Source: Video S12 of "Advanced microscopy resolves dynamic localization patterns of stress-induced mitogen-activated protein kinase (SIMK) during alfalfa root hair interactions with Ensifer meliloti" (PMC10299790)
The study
The authors image the stress-induced mitogen-activated protein kinase SIMK in root hairs of alfalfa (Medicago sativa) during early contact with the nitrogen-fixing symbiotic bacterium Ensifer meliloti, using live light-sheet microscopy and, in other experiments, immunolabelling of fixed roots.

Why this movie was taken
It is the time-lapse for root hairs at the stage of rhizobia attachment. The plantlet stably expresses GFP-tagged SIMK under the 35S promoter (green). The bacteria express mRFP (shown in magenta). Roots were inoculated and imaged 3-4 days later, in the non-elongating root zone, embedded in low-melting agarose in nitrogen-free medium. Single panel showing several root hairs. Light-sheet z-stacks were taken every 2 min with a 10x objective; the printed clock runs from 0 to 80 min. No scale bar is visible; original sampling was 0.466 µm per pixel, but the movie may be cropped or enlarged. Whether frames are single sections or projections is not stated.

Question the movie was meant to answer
Where is GFP-SIMK in root hairs in contact with rhizobia, and does its distribution change or stay the same over the recording?

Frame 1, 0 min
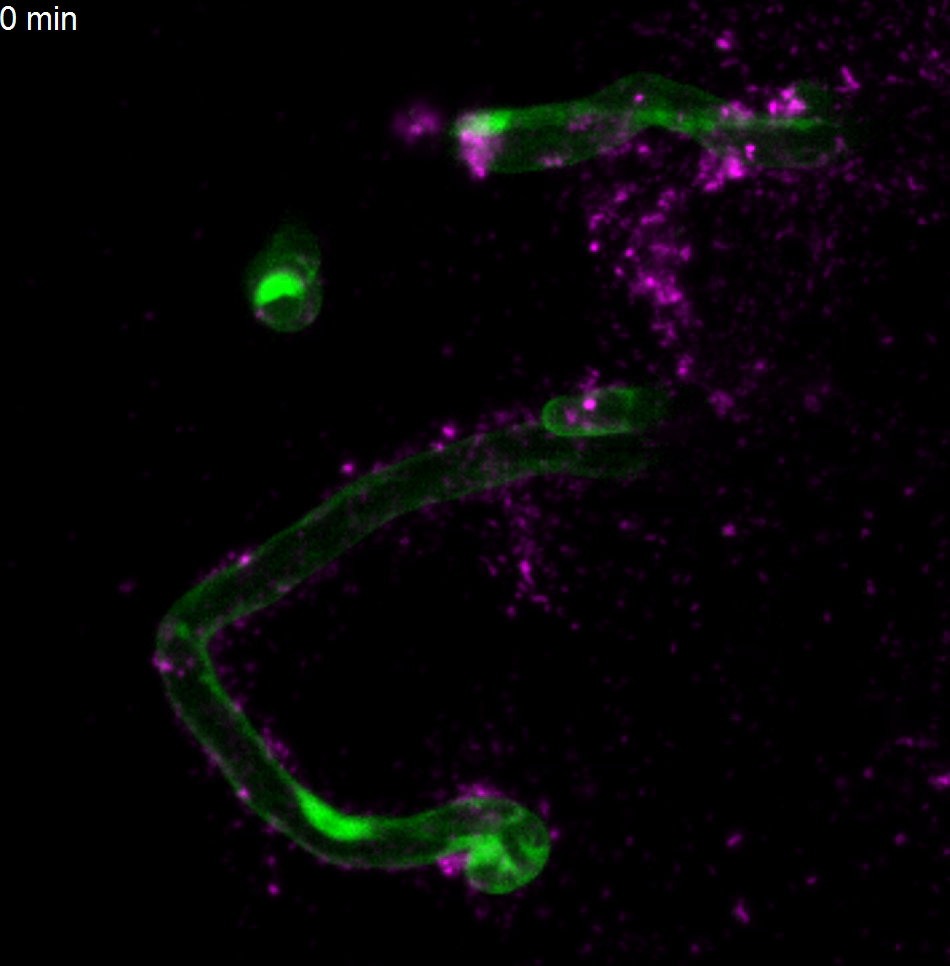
Each root hair is a single tubular epidermal cell, with a thin layer of cytoplasm lining its wall around a large vacuole. In legumes, root flavonoids induce rhizobia to make Nod factors, which redirect tip growth so that the hair curls around attached bacteria; an infection thread may then grow inward from that pocket. SIMK is a MAP kinase, known from other work to occupy both nucleus and cytoplasm, to leave nuclei under salt stress (PMC4036504) and to help regulate root hair tip growth (PMC13248438). The movie asks whether GFP-SIMK relocates while hairs are in contact with rhizobia. GFP reports where the kinase is, not whether it is active, and 35S drives it above native levels.

The longest hair has already bent sharply and curled at its tip, so it responded before recording began. GFP-SIMK fills the curl, where cytoplasmic strands cross darker, probably vacuolar spaces, and mRFP rhizobia cluster in the concave side. A loose row of much fainter mRFP spots lies over the curl itself; these could be bacteria on its surface or inside it, and they form no continuous infection thread. Behind the curl, a bright spindle-shaped body against the wall is probably the nucleus. The shank carries only a thin peripheral layer of GFP-SIMK around its vacuole, with scattered bacteria outside. Another hair has rhizobia massed on its tip beside a GFP-SIMK-rich patch; a short hair holds a bright crescent, probably its nucleus.

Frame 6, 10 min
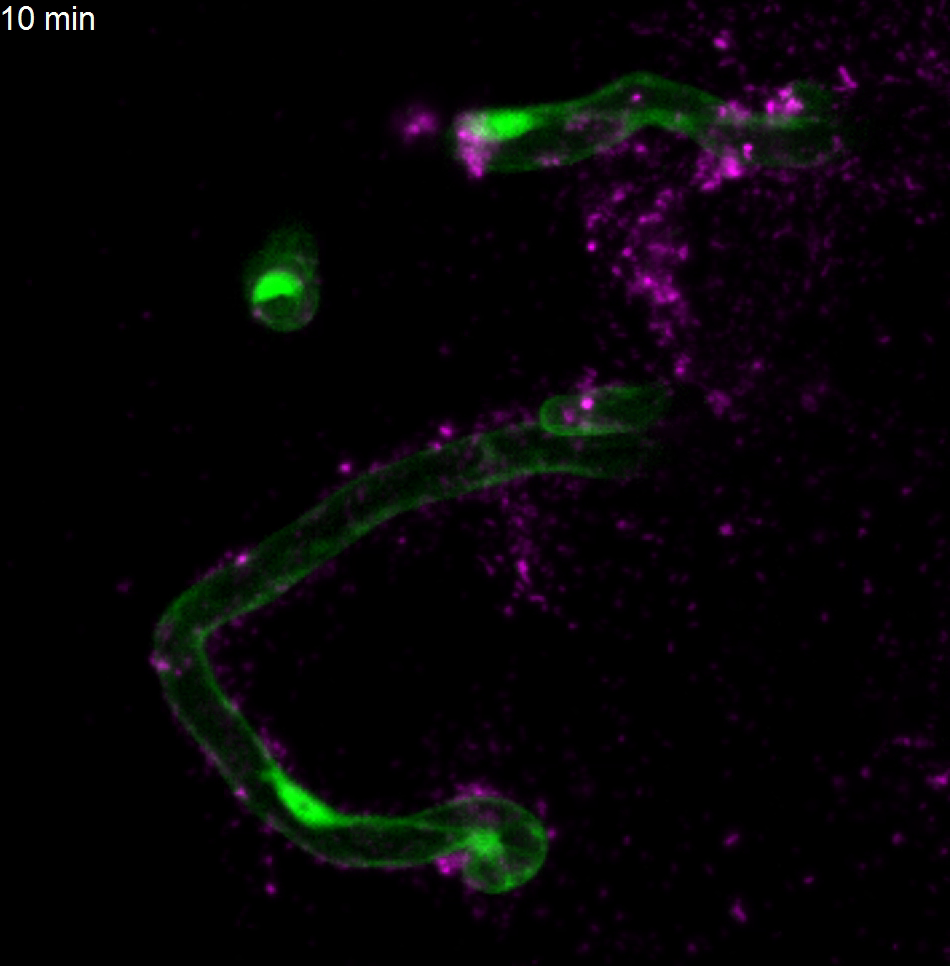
The curled hair keeps its shape while its interior reorganises. Within the curl, the cytoplasmic strands that crossed it thin out, and total GFP-SIMK there falls by about a quarter in the first 4 min, leaving the compact patch beside the bacteria on the concave side, with fine strands radiating to the cortex. The patch was already present and does not brighten, so it is what remains as the surrounding cytoplasm clears, rather than cytoplasm newly gathering at the bacteria. Bulk cytoplasm carrying the kinase would look the same as specific recruitment.

The spindle-shaped body moves back along the wall, away from the curl, by about two fifths of its length, nearly all within the first 6 min. It now shows a small dark spot, probably a nucleolus that excludes GFP-SIMK, which strengthens its identification as the nucleus. Actin-based transport probably moves it.

In the hair with rhizobia on its tip, the GFP-SIMK patch roughly doubles its bright area and becomes spindle-shaped just behind the bacteria, so it may be that hair's nucleus rather than apical cytoplasm. The attached bacteria stay put, and no hair visibly elongates.

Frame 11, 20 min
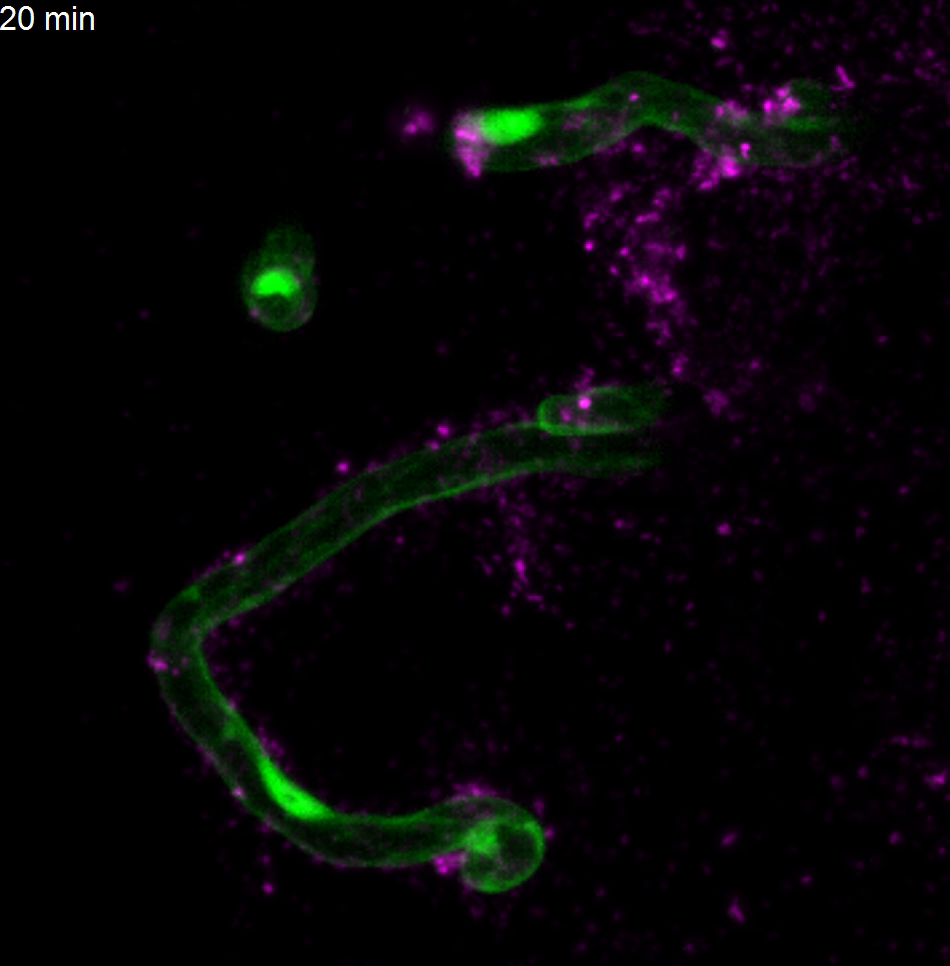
The curled hair keeps its cytoplasm anchored at the bacteria while the rest of its interior keeps moving. The GFP-SIMK patch stays beside the rhizobia throughout, but the strands around it rearrange, and late in the interval they border a rounded dark space toward the outer side of the curl, probably a vacuole lobe. A patch that persists while its strands turn over suggests a maintained cytoplasmic accumulation rather than passing streaming, though this still does not show specific recruitment of the kinase.

The nucleus creeps a little farther from the curl, more slowly than before, and stretches along the wall into a tapered spindle, as if pulled by cytoskeletal strands. Small GFP-SIMK-rich clumps appear and shift in the shank, probably streaming cytoplasm.

In the hair with rhizobia on its tip, the bright body fills out into a smooth oval and draws slightly back from the bacteria, making a nucleus more likely. The bacteria remain attached, and no infection thread is visible.

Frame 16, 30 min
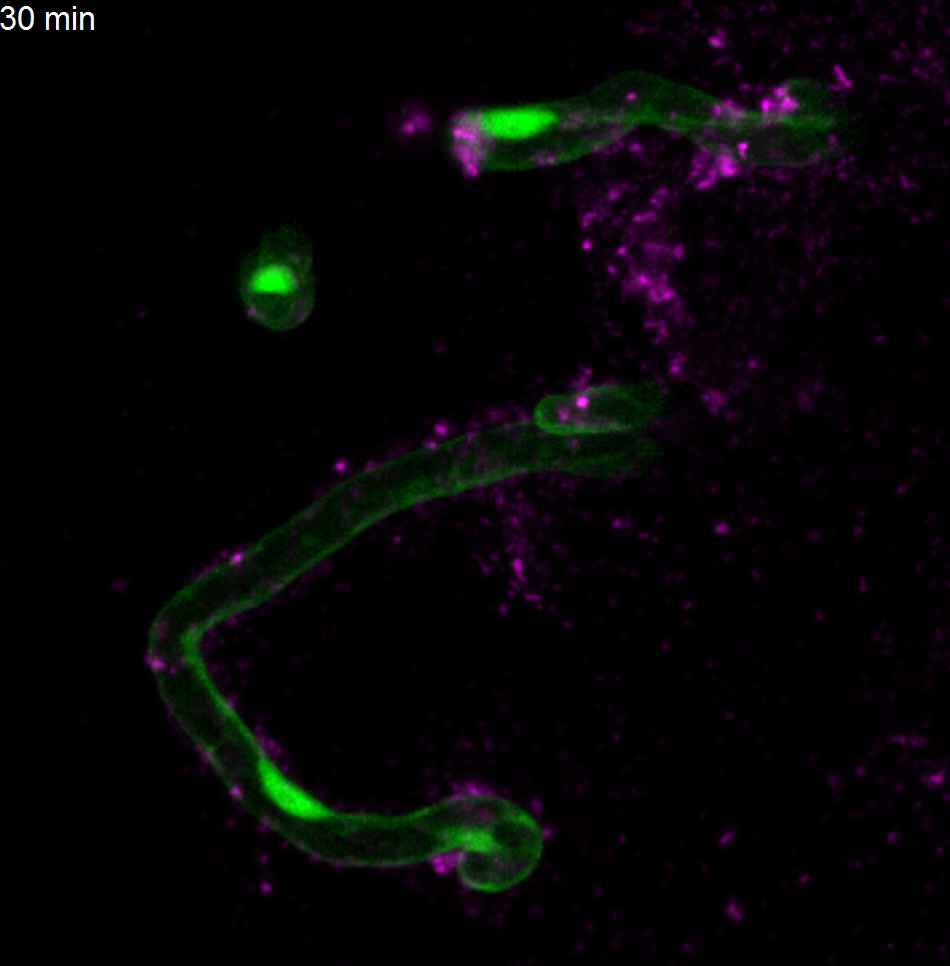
The curled hair's nucleus has now stopped retreating. It holds its place against the inner wall while its GFP-SIMK level stays high, so the earlier movement was a brief repositioning rather than steady migration. Cytoplasm collects along that same wall, forming a continuous GFP-SIMK-rich band from the nucleus back to the sharp bend. Elsewhere in the shank, clumps appear and vanish within one or two time points, as expected of streaming.

At the infection site, the GFP-SIMK patch stays beside the rhizobia but draws out from a compact mass into a short bar pointing back into the shank. This could be an early cytoplasmic bridge, which in other work precedes infection thread growth, or just a rearranged strand between vacuole lobes; no bacteria have visibly entered it.

In the hair with rhizobia on its tip, the probable nucleus lengthens along the wall, and late in the interval a cytoplasmic strand connects it toward the hair base. Its tip bacteria stay attached, and no hair visibly elongates.

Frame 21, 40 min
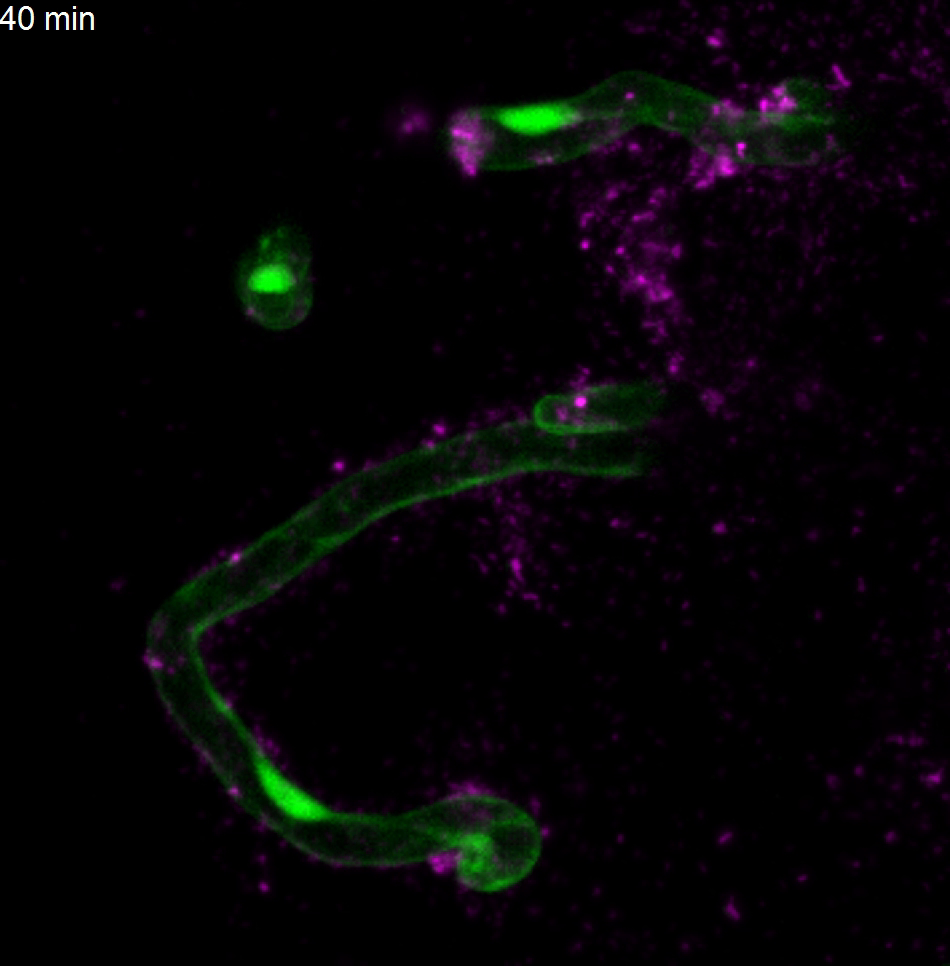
The nucleus of the hair with rhizobia on its tip is now retreating toward the hair base. It moves nearly a third of its length along the wall, mostly in the second half of the interval, leaving a gap of dimmer cytoplasm behind the bacteria. It stays compact and rich in GFP-SIMK, so a whole organelle is being moved, probably along actin, rather than the kinase leaving the tip. In other work, a migrating nucleus and a column of cytoplasm accompany a growing infection thread down the hair (PMC9991063), but no thread is visible here.

In the curled hair the nucleus stays put. The GFP-SIMK bar at the infection site first pulls back into a compact mass, then folds into a hook that reaches round into the curled tip, still beside the bacteria. This weakens my earlier suggestion of a cytoplasmic bridge into the shank and favours cytoplasm rearranging around vacuole lobes. Cytoplasm thins at the sharp bend while the wall layer thickens farther toward the base, probably through streaming. GFP-SIMK thus remains nuclear and cytoplasmic, with no visible exchange between the two.

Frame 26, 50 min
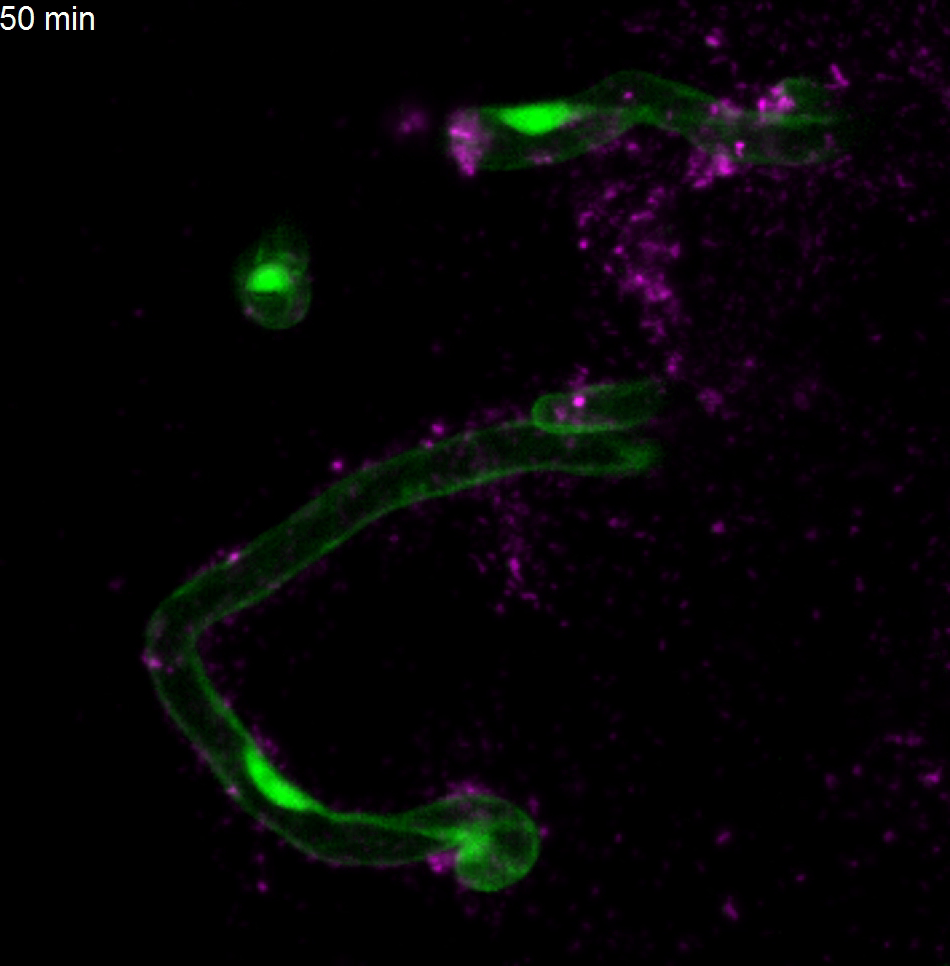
The curled hair now links its nucleus to the infection site through a continuous strand of cytoplasm. The GFP-SIMK hook first opens into a star-shaped patch beside the bacteria. A strand from this patch then thickens along the inner side of the hair, reaching the tapered front of the nucleus in the second half of the interval. This revives the cytoplasmic bridge I had discounted at 40 min, though no rhizobia have visibly entered it, and a strand squeezed between vacuole lobes could look the same. A rounded dark space, probably a vacuole lobe, reappears in the curl next to the patch.

The nucleus meanwhile resumes its slow retreat, by about a quarter of its length, so its pause was temporary. It probably remains tethered to the tip cytoplasm by actin while being drawn back.

In the hair with rhizobia on its tip, the nucleus stops retreating and only changes outline. In every hair where a nucleus can be recognised, GFP-SIMK stays concentrated there, so the changes reflect moving cytoplasm and organelles rather than visible nuclear exchange.

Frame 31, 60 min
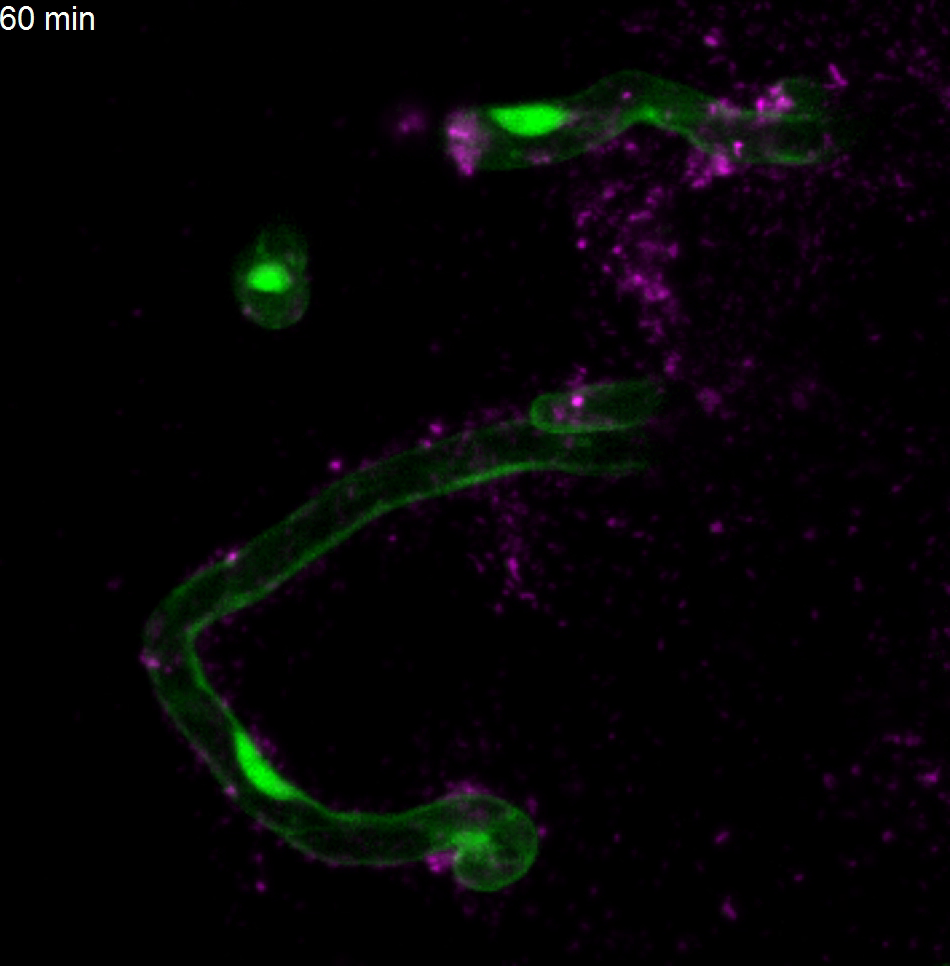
The curled hair does not keep the cytoplasmic bridge seen at 50 min. By about 54 min the strand across the hair's interior gives way to a GFP-SIMK layer along the inner wall, and the patch beside the rhizobia alternates between a compact mass and a star with radiating strands, ending as a small bar. This turnover within minutes favours streaming around shifting vacuole lobes over a stable track for an infection thread. The patch itself persists, and neither the bacterial cluster nor the fainter mRFP spots over the curl advance.

The nucleus retreats by about a quarter of its length in the first 4 min, then stops, flattened against the inner wall. It again moves in short bouts, probably pulled by actin. From there, cytoplasm thickens into a continuous band around the sharp bend toward the hair base, while a GFP-SIMK-rich clump at the visible basal end disperses.

In the hair with rhizobia on its tip, the nucleus shifts slightly toward the bacteria and back, with no net displacement of note, while streaming cytoplasm collects at the hair's bend. Nuclear GFP-SIMK stays high throughout, with no visible loss to the cytoplasm.

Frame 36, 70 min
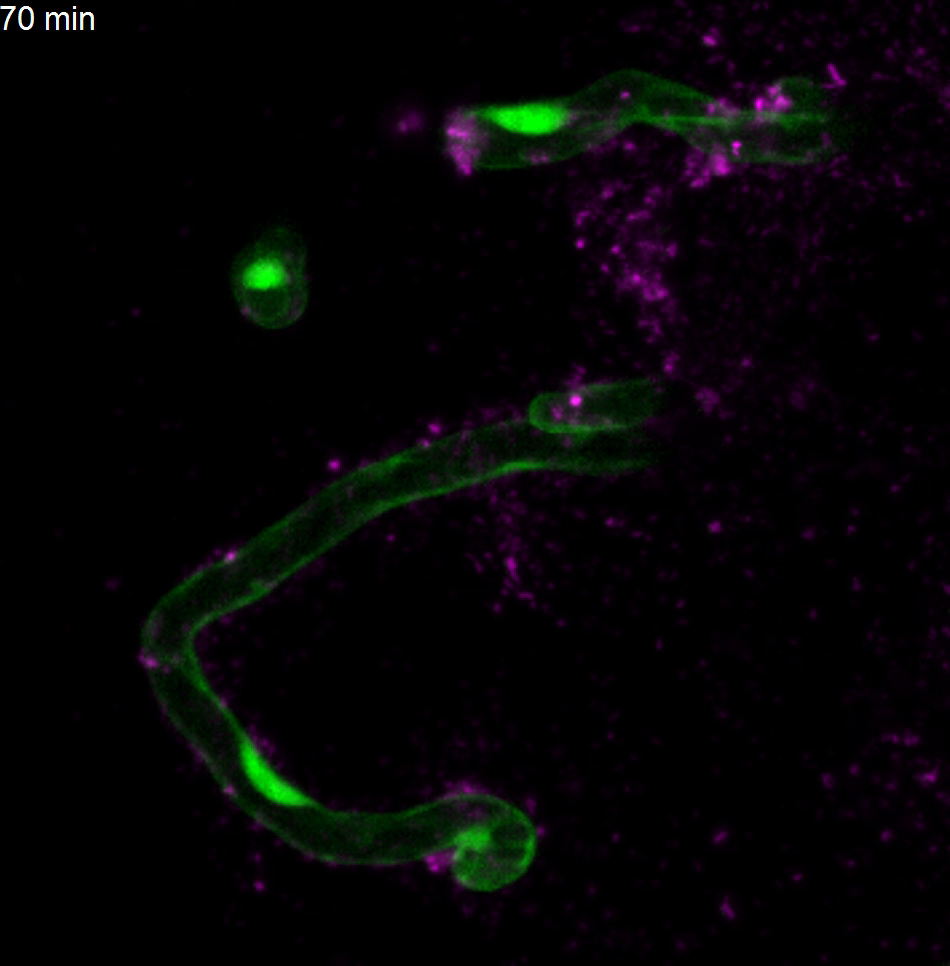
The curled hair's nucleus has stopped retreating and moves back toward the infection site, by about a fifth of its length, nearly all of it between 62 and 66 min, before settling. It stretches along the inner wall as it moves and then shortens again. Its position is therefore probably a balance of cytoskeletal pulls in both directions, rather than steady withdrawal from the bacteria.

Behind it, the cytoplasmic band around the sharp bend keeps remodelling. Strands branch from it across the vacuole from about 64 min; one near the bend is thickest at 68 min and only a fine thread two minutes later, when the band is also thinner. In the curl, the GFP-SIMK patch broadens, then compacts beside the rhizobia, ending with strands that reach the cortex between dark, probably vacuolar, lobes. The patch again outlasts its strands, and no infection thread is evident.

In the hair with rhizobia on its tip, the nucleus stays put while a strand toward the base forms, breaks up and partly re-forms. GFP-SIMK remains concentrated in the nuclei throughout, so cytoplasm is moving without visible nuclear export.

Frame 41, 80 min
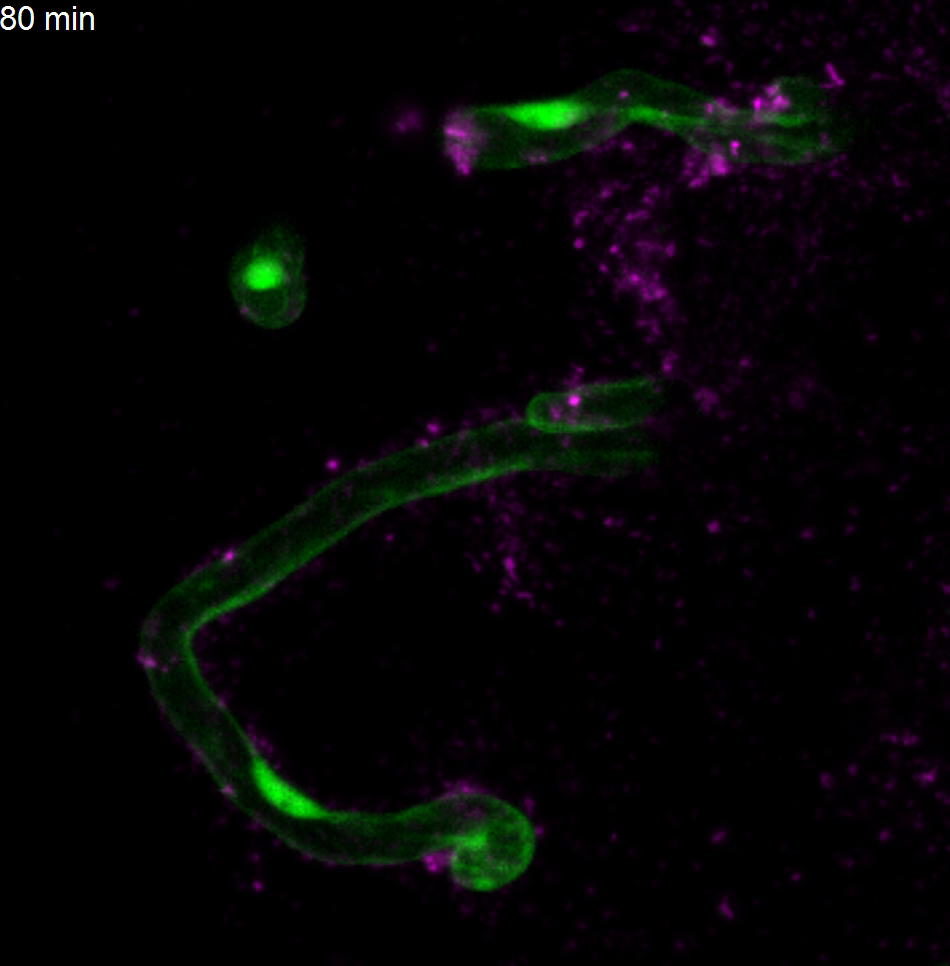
Nuclei in the two main hairs now move in opposite directions relative to their bacteria, so each is probably positioned by its own cell's cytoskeleton. The curled hair's nucleus creeps back toward the infection site by a little over a quarter of its length, extending the reversal seen at 70 min, and has now regained about half of its earlier retreat. In the hair with rhizobia on its tip, the nucleus resumes its retreat in steps, by a similar fraction of its length, while cytoplasm thickens at the hair's bend and splits into strands toward the base.

In the curl, cytoplasm first collects in an arc around a dark, probably vacuolar, lobe in the curled tip, at about 74-76 min. It then spreads more evenly through the tip and the lobes become less distinct, though a small GFP-SIMK concentration stays beside the rhizobia. Basal strands in the shank brighten and fade within minutes, as expected of streaming.

Over 80 min, GFP-SIMK has stayed nuclear and cytoplasmic, with a persistent but changeable pool at the bacterial contact. Cytoplasmic redistribution can explain this without kinase-specific recruitment. No infection thread became visible.

